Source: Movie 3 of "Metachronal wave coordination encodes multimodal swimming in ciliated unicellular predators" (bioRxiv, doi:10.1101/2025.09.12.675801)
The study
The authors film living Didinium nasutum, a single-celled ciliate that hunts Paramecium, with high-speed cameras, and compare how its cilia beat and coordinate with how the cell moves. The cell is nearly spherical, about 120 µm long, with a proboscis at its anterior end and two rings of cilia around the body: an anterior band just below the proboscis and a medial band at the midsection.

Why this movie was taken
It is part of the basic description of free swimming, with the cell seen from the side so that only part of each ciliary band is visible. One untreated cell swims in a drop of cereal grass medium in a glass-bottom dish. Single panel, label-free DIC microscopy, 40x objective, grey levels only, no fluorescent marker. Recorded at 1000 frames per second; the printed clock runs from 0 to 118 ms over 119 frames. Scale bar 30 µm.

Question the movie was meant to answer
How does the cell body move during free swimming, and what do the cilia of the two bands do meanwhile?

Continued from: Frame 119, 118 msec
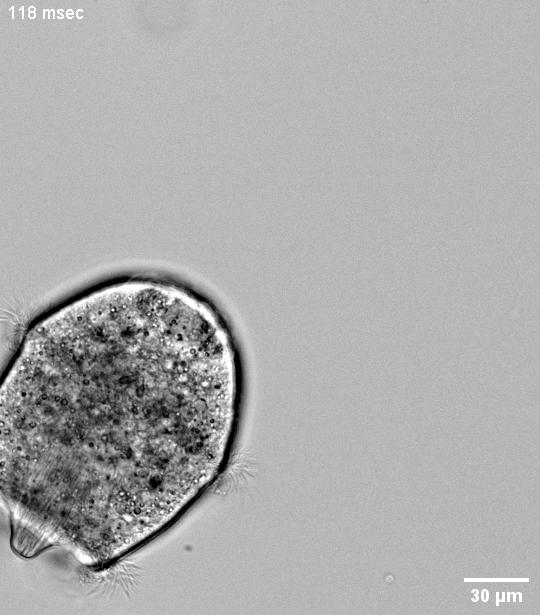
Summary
Didinium swims by summing force from many cilia that beat in sequence around two belts. From 0 to 118 ms the cell travels about 150 µm proboscis first, at about 1.2–1.3 mm/s, with speed varying by only a few per cent and no stall or backward step. It rolls from the first frame on: granules drift sideways relative to the outline at about 0.2 µm/ms, some 21 µm in all, which for a cell of this width means at least about 25° of roll, or 4 rad/s. The long axis also turns by roughly 10°, about 7° of it after 58 ms, and the path bends with it, while the outline and proboscis sharpen gradually, so some tilt or depth change accompanies the roll. Meanwhile each visible medial tuft repeats one order: cilia curl forward, stand upright, sweep rearward, then drop from view. New forward fans come up on one flank at about 5, 30, 55, 77 and 98 ms, and on the other about every 27 ms. In the anterior band, bunches of extended cilia travel along the rim at about 1 µm/ms, passing any point about 41 times a second. Viscosity stops a cell almost at once, so steady speed means steady total force, as expected if the strokes are spread out in time.

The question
The movie largely answers it. The body moves forward steadily, rolls and slowly turns. Both bands beat throughout. A metachronal wave crosses the anterior band in the same direction as the roll, but about five times faster than the granules drift, so it is not just cilia carried round by the body. Fainter bands just behind the medial belt move the same way at a similar speed. The medial flanks sometimes nearly match (37–43 ms) and sometimes differ (53–58, 68–88 ms), with no visible effect on speed. Timing between the bands and the wave on the hidden side stay open. The handedness of the wave also stays open, because it is unclear which face of the cell is in focus. No sustained ciliary reversal is seen.

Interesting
First, the wave is about 26 µm long on the anterior band and perhaps 20 µm on the medial belt. Because the body rolls along with the wave, each cilium probably beats somewhat slower than the 41 passages a second, perhaps near 35 Hz. Paramecium also carries waves at about 1 µm/ms, and it has been argued that if its cilia all beat together it would advance in jerks (PMC8208649). Confidence is high for the anterior wave, moderate for the medial one. Kymographs of bands viewed end-on would settle both.

Second, roll combined with a roughly 10° turn could be a fragment of a helical path, which would sweep the proboscis through more water when hunting. In simulated ciliated swimmers, chiral wave patterns generally give spin and thin helices (PMC8187229). Roll is secure here, a helix speculative. Longer three-dimensional tracking would decide.

Third, a free particle moves about 21 µm, mostly sideways away from the swimming path, while another, probably stuck, stays put. Its course bends as the cell nears, which suits flow made by the swimmer and might warn prey, but its nearly constant speed also allows background drift. Confidence is low; tracer-bead velocimetry, with and without a swimmer, would test it.

